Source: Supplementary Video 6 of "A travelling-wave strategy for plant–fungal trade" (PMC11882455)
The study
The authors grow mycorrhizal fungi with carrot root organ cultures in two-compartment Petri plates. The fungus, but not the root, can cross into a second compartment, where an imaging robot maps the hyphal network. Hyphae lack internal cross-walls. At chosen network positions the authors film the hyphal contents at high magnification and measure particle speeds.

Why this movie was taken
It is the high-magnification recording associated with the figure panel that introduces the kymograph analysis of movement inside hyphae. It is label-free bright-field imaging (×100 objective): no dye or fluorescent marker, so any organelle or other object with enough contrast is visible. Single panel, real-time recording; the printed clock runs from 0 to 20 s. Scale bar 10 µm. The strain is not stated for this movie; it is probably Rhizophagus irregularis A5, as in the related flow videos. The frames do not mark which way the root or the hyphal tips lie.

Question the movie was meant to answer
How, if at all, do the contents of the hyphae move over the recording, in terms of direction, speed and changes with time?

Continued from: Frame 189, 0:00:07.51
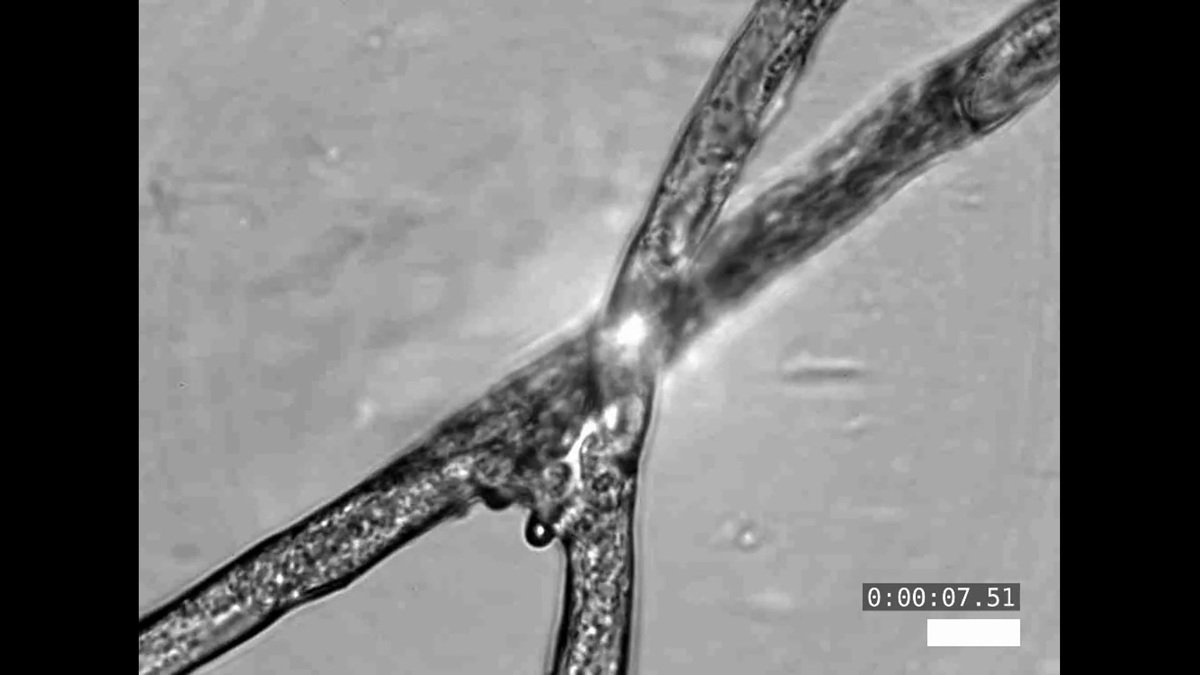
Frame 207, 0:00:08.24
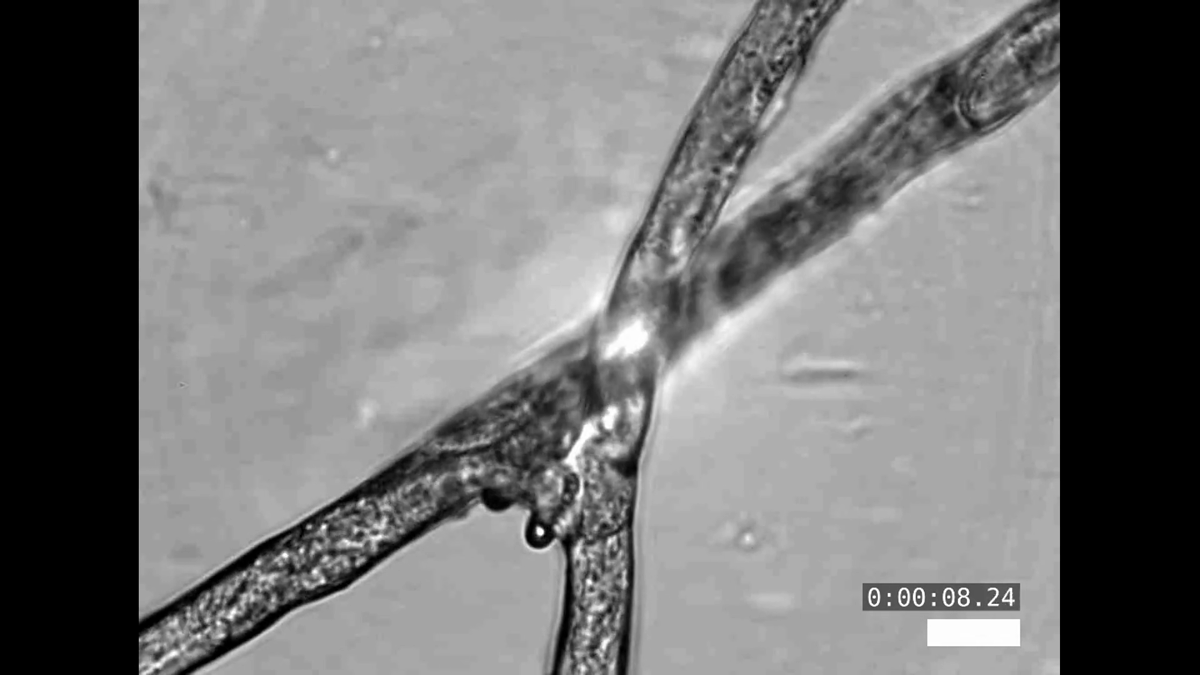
The reversed stream has started to weaken but keeps its direction. The upper right arm still sends cytoplasm inward at about 19-21 µm/s, the lower left arm outward at about 7 µm/s, down from 9-10, and the lower arm outward at about 8 µm/s. Fast organelles in the upper arm also run toward the junction, at about 6-8 µm/s.

An elongated, pale-rimmed body about 10 µm long takes shape in the broad region above the crotch at about 7.9 s and slides outward by only a micrometre or two by 8.24 s, in keeping with the surrounding flow. It is probably a vacuole, which other work shows can store polyphosphate. The arched line coincides with this body's lower edge, so it is at least partly a boundary of moving contents.

At the crotch itself, ring-shaped bodies appear between the lower left and lower arms, and material there drifts toward the lower arm at one to two µm/s. That is the first hint that cytoplasm may pass between the two hyphae. Beside it in the lower arm, a broad rounded region travels more slowly than the granules farther out.

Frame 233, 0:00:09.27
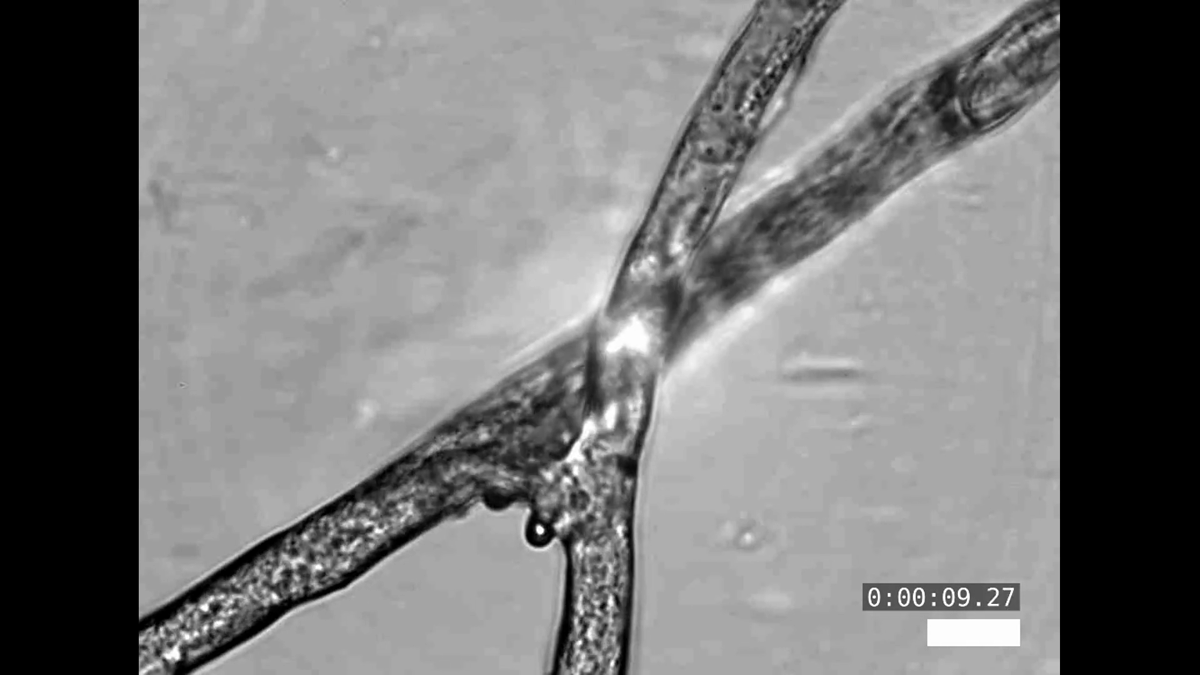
The fast inward stream in the upper right arm thins out. It still runs at about 17-18 µm/s near 8.5 s, but by 9.27 s few fast bodies remain and slow movement dominates. This exposes two opposing slow streams side by side: along the side nearest the upper arm, contents move outward at about 3-3.5 µm/s, while the middle creeps toward the junction at 1-2 µm/s. Traffic within this one hypha is therefore two-way, which suits motor-driven transport continuing after the bulk push fades, although a slow return flow could also contribute.

The lower left arm still carries cytoplasm outward, down from about 7 to 4-5 µm/s, and the lower arm slows from about 8 to 5-6 µm/s. The upper arm keeps feeding the junction with organelles at about 6 µm/s, past slower ones along its walls.

Fine, lengthwise-streaked cytoplasm replaces dark clusters in the upper right arm, as expected of organelles drawn out along two lanes. In the lower arm, the broad rounded region breaks into granules and moves on, so it was cargo.

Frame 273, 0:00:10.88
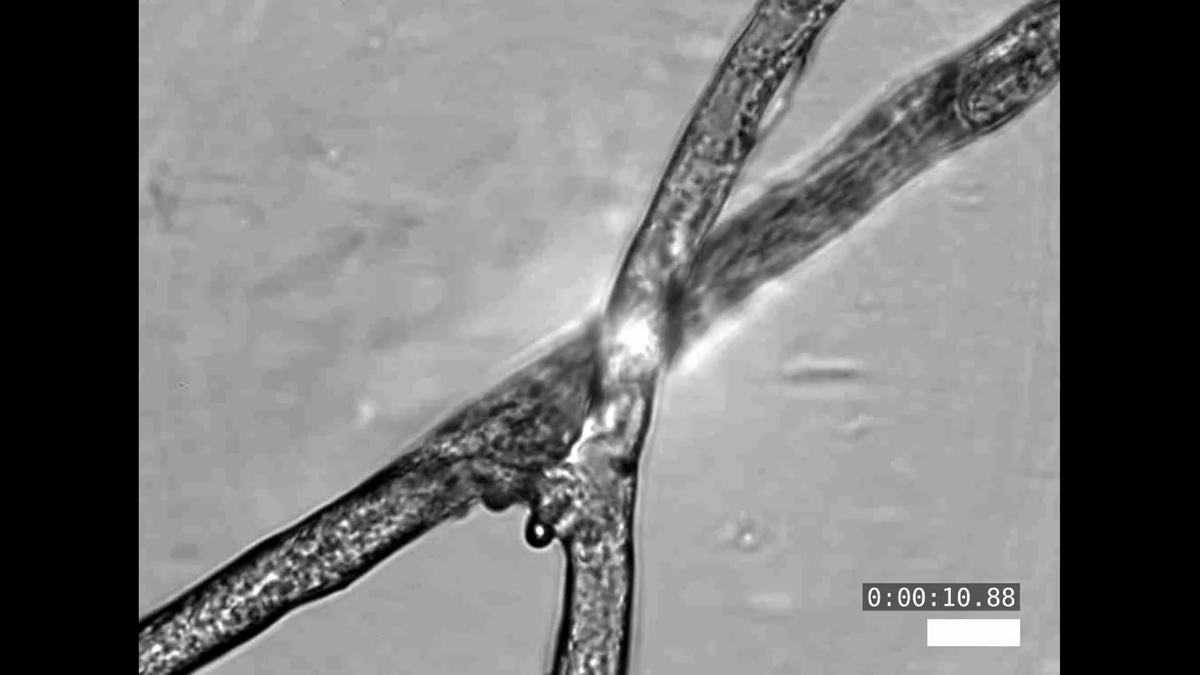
The two hyphae now behave differently. In the lower left arm the outward flow fades from about 4-5 to 1-2 µm/s, whereas the lower arm picks up again to 7-9 µm/s outward. The lower arm's stretch above the crotch moves at only about 2-3 µm/s, so the upper arm alone cannot be its supply. Contents at the crotch meanwhile drift from the lower left arm's side into the lower arm at about 2-3 µm/s. Together these observations point to an open connection there, with cytoplasm crossing between hyphae; in other work R. irregularis hyphae do fuse into one cellular continuum (PMC10964749).

The slender, oblique bodies that replace vesicle-like ones beside the crotch lie along this inflow, and the smoother cytoplasm on the far side comes down slowly from the upper arm. The side-by-side contrast is thus two streams joining. A few organelles in the lower arm move the opposite way, toward the junction, at about 4 µm/s.

In the upper right arm slow two-way movement continues, outward at about 3.5 µm/s on the side nearest the upper arm. Beyond the curved boundary, a new stream starts toward the junction at 8-9 µm/s from about 10.2 s.

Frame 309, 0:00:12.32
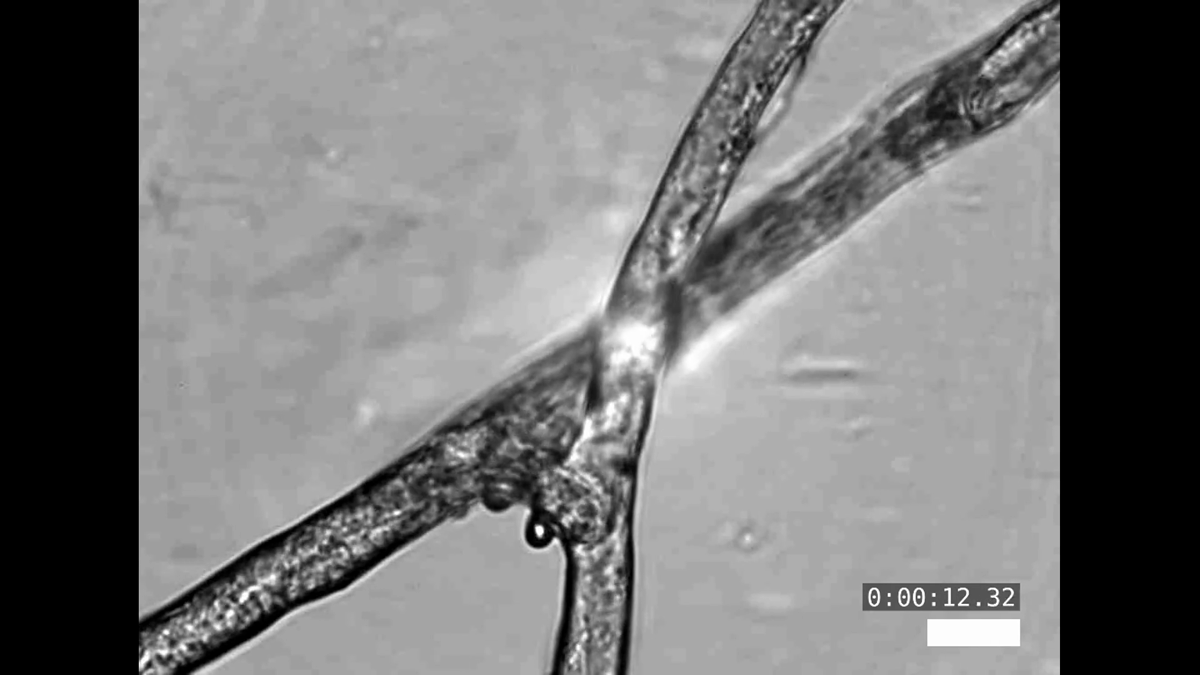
Cytoplasm is crossing from the lower left-upper right hypha into the lower arm through the crotch. Granules there stream into the lower arm at about 3-4 µm/s and swing outward along it, and the rounded mass of vesicle-like bodies beside the crotch, growing from about 5 to 7-8 µm wide, is this inflow spreading into the lower arm.

The timing fits. At about 11.2-11.6 s the lower left arm's outward flow stops and its contents surge briefly toward the junction at 2-3 µm/s, while the upper right arm sends a stream inward at about 6-7 µm/s. With both arms delivering to the junction, the lower arm peaks at 9-10 µm/s outward at 11.2 s, then drops to about 3 µm/s. The lower arm above the crotch stays at 1-2 µm/s, so the extra flow entered at the crotch. The walls and surroundings do not move in the surge. A changed pressure balance between the joined hyphae would explain the diversion.

The upper right arm's inward stream passes the curved boundary without stopping, so that boundary is not a closed septum. Slow outward movement of about 3.5 µm/s persists on the side nearest the upper arm.

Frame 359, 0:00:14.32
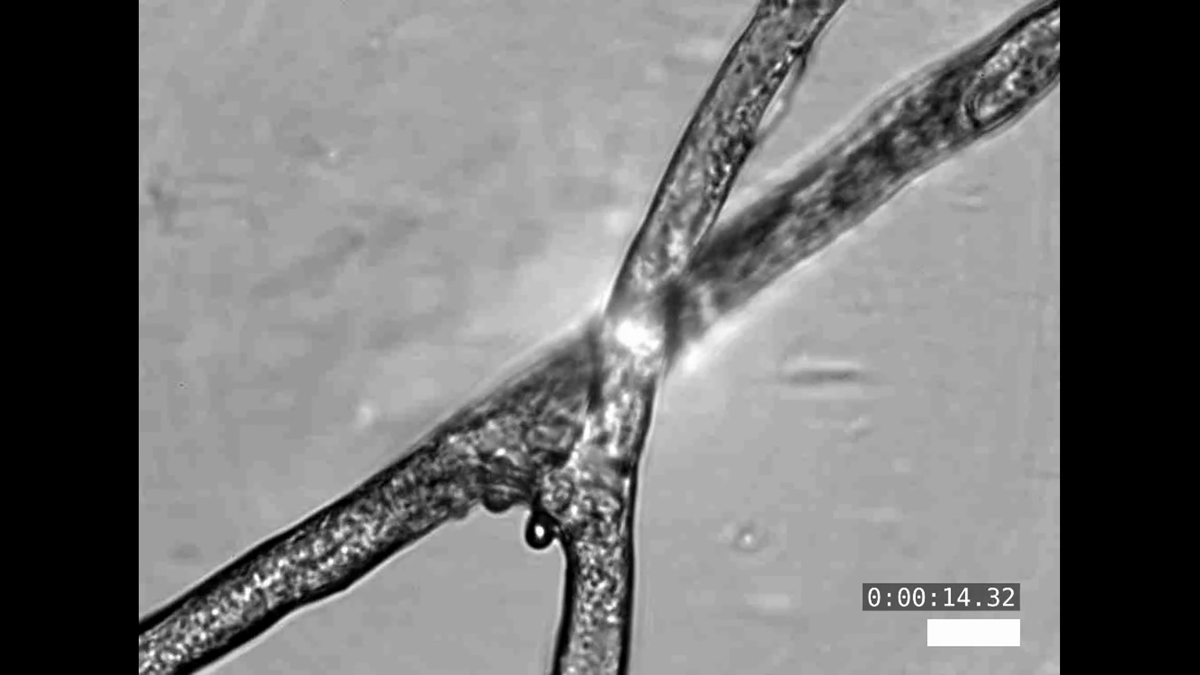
Cytoplasm continues to pass from the lower left arm through the crotch into the lower arm, at about 3 µm/s, and then runs outward there at 3-5 µm/s. The rounded mass breaks up from about 13 s because its granules are carried along the lower arm, refilling stretches that had been smooth. The lower left arm supplies it by drifting toward the junction at 1-2 µm/s.

The upper right arm carries opposing streams side by side. A dark organelle cluster slides toward the junction at about 3-4 µm/s in its middle and lower part, while bodies on the side nearest the upper arm move outward at about 3.5 µm/s. In the broad region above the crotch, contents also move slowly toward the upper right arm at 2-3 µm/s, so this outward lane probably continues from the lower left arm. Equal, moderate speeds in both directions suit motor-driven traffic on separate tracks, with the pressure-driven component now weak; a circulating flow is not excluded.

The upper arm's contents creep toward the junction at about 1-1.5 µm/s. The curved boundary farther out holds its place while granules change beyond it, favouring a fixed wall feature.

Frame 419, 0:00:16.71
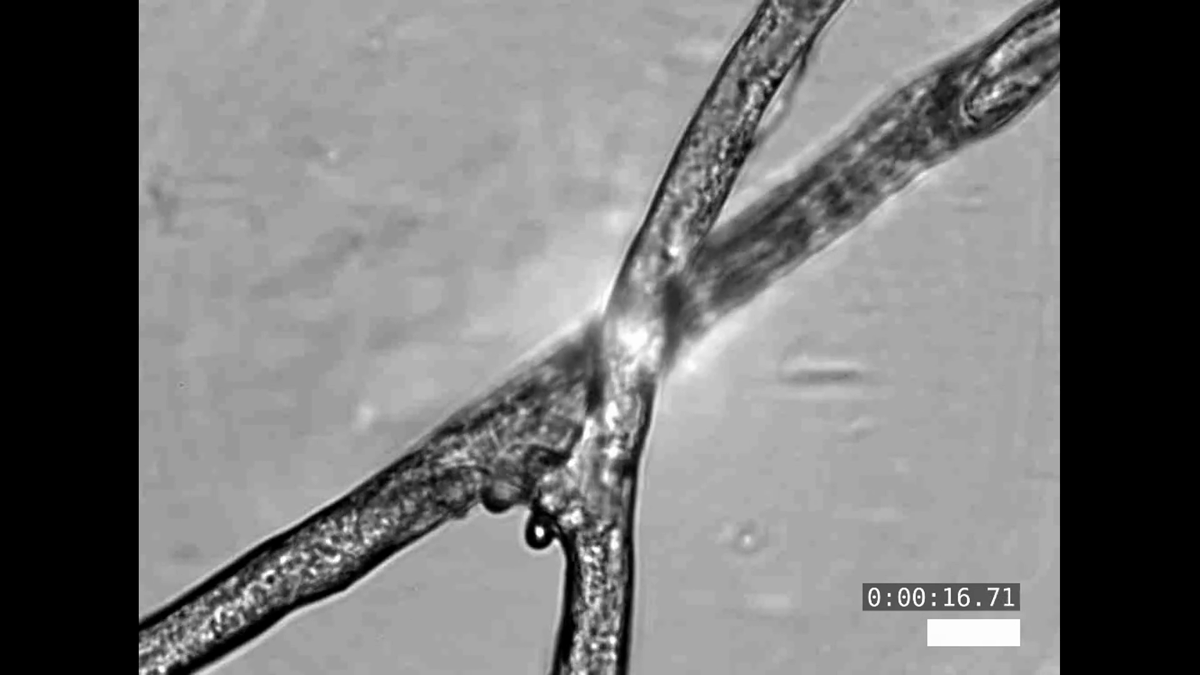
The upper right arm's inward stream speeds up. Its dark organelle cluster keeps travelling toward the junction, at about 3 µm/s at first and about 5 µm/s by 16 s, until it breaks into streaks near the arm's base. Along the side nearest the upper arm, other bodies keep moving outward at about 3.5 µm/s, so the two lanes persist and the inward one quickened without slowing the outward one. Independent motor traffic, or a small bulk push confined to part of the tube, could do this.

The lower left arm also becomes two-way from about 14.5-15 s: granules move outward at about 1.5-2 µm/s on the side facing the crotch and toward the junction at 2.5-3 µm/s in the middle and outer part.

The crossing at the crotch subsides, from about 2 µm/s to below 1 µm/s by 16 s, and the granular mass there thins to smoother cytoplasm. The lower arm continues outward at about 3-4 µm/s with fewer granules arriving. The upper arm mostly creeps toward the junction at 1-1.5 µm/s, while a few organelles on its side nearest the upper right arm run outward.

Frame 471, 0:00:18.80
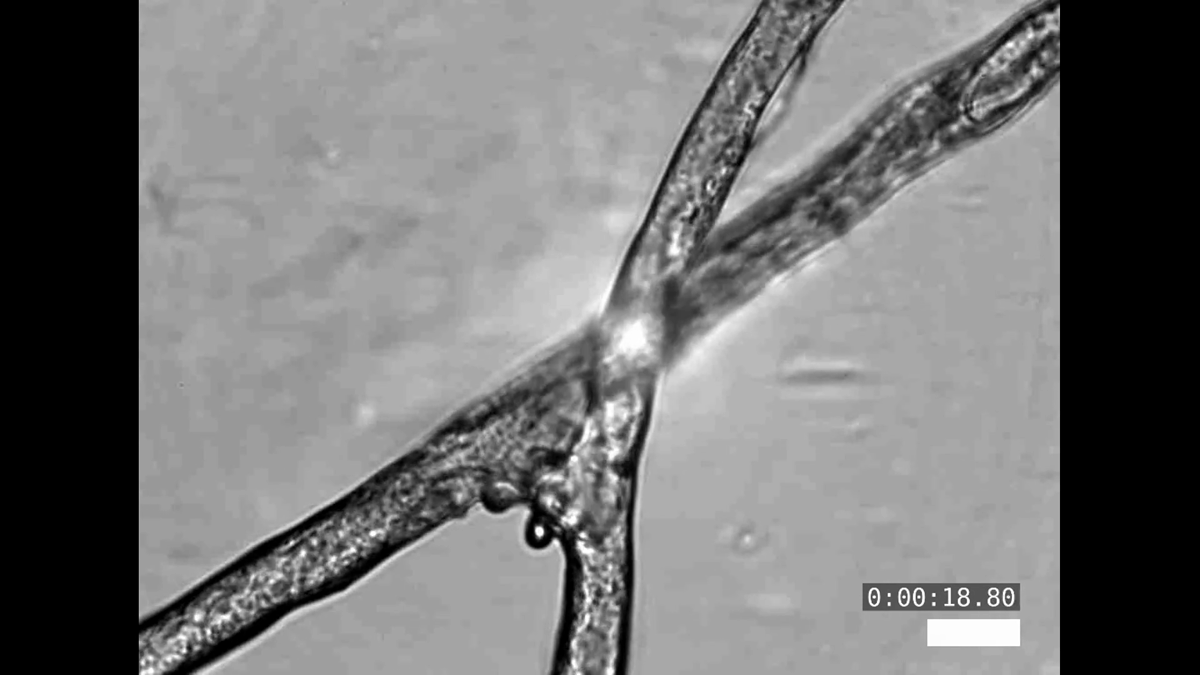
Slow two-way transport now dominates. In the middle of the upper right arm, inward movement falls from about 5 to 2 µm/s, and a dark cluster midway along creeps toward the junction at that pace. On the side away from the upper arm, organelles still run inward at 3.5-4 µm/s, and on the side nearest it they run outward at about 3-3.5 µm/s. The dark streak along that side lies in the outward lane, so it need not be tethered material.

The lower left arm shows the same arrangement: outward at about 2 µm/s, mostly on the side facing the crotch, and toward the junction at about 3 µm/s in the outer half. With no single direction prevailing, bulk flow here must be small, and motors on oppositely directed tracks are the likeliest drive.

The lower arm still runs outward, slowing from about 3 to 2 µm/s, with little now entering at the crotch. The upper arm moves toward the junction at 1-1.5 µm/s, with a few organelles going outward at 3-4 µm/s beside them. Its dark granules therefore creep rather than hold position. A pale body, perhaps a vacuole, passes beyond the fixed curved boundary.

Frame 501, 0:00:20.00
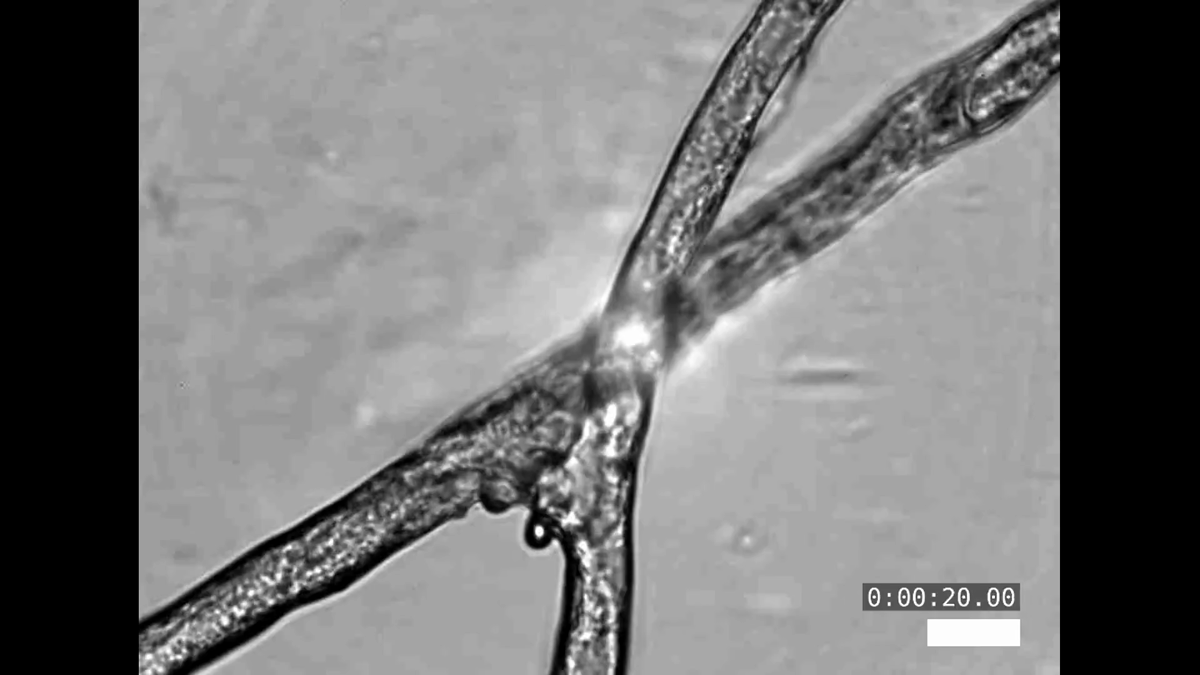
Two-way traffic continues to the end without a new surge. In the upper right arm a compact dark cluster slides toward the junction at about 4 µm/s on the side away from the upper arm, while bodies on the opposite side move outward at 3-3.5 µm/s. The lower left arm carries granules outward at about 2 µm/s and toward the junction at about 3 µm/s in different lanes. The lower arm still drains outward at 1.5-2.5 µm/s, and the upper arm's contents drift toward the junction at 1-1.5 µm/s.

Over 20 s the hyphae thus show two kinds of movement. A strong bulk flow surges one way, stops, reverses at about 3.4-4.4 s, surges back and fades after about 9-12 s. Beneath it, slow opposing streams of about 1.5-4 µm/s persist through much of the recording and dominate the end. Fluctuating pressure differences would explain the first, and motor transport on opposed tracks the second, although the movie tests neither. In a transport network this would let carbon-rich and phosphorus-rich cargo travel in opposite directions within one hypha.

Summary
Arbuscular mycorrhizal hyphae are continuous tubes, so nuclei, organelles and nutrient stores can travel together over long distances. Here two hyphae cross, one made of the lower left and upper right arms, the other of the lower and upper arms. A strong stream first runs into the crossing along the two lower arms and out along the two upper ones, peaking at about 1.4 s (upper right 34, lower left 19, lower 11 µm/s). It brakes smoothly and reverses, at about 3.4-3.8 s in the lower-upper hypha and 4.2-4.4 s in the other. The reversed stream peaks at about 7.4 s (upper right 23, lower left and lower about 10 µm/s) and then fades. Between about 9.5 and 15 s, cytoplasm crosses at the crotch into the lower arm at 2-4 µm/s. From about 15 s, slow opposing streams of 1.5-5 µm/s dominate in the lower left and upper right arms. Pressure-driven bulk flow plus motor transport would fit, but neither was tested.

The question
The movie answers this well. The contents move throughout, in both directions along each hypha, at about 1-35 µm/s. Direction changes with time: all four arms reverse within about one second of each other, and the same granules stop and retrace their path. Direction also differs within a tube: in the upper right arm from about 8 s, contents move outward at about 3-3.5 µm/s on the side nearest the upper arm while others move inward at 2-5 µm/s, and the lower left arm shows the same two-way traffic from about 15 s. Root-ward or tip-ward direction cannot be assigned, and exact speeds in the upper right arm are less certain because it is out of focus.

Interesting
1. Fast flow that reverses as a whole coexists with slow streams that ignore the reversal. Probably pressure moves the bulk cytoplasm while motors carry selected organelles; I am confident of the two components, less so of their causes. Filming after cytoskeleton or motor inhibition, or while pressure is altered at one end, would separate them.

2. The two hyphae reverse about 0.8 s apart, yet exchange cytoplasm at the crotch from about 9.5 to 15 s, when the lower arm flows two to five times faster below the crotch than above it. A narrow fusion, through which flow depends on the pressure balance, would explain both. I am fairly confident of the exchange, less of the anatomy. A wall stain in confocal sections, or photoactivating a cytoplasmic tracer in one arm, would test it.

3. What reversed the flow lies outside the field. Growth, uptake or a changed connection elsewhere could shift pressure within seconds. Filming several sites of one network at once would show how far a reversal spreads and whether it recurs.

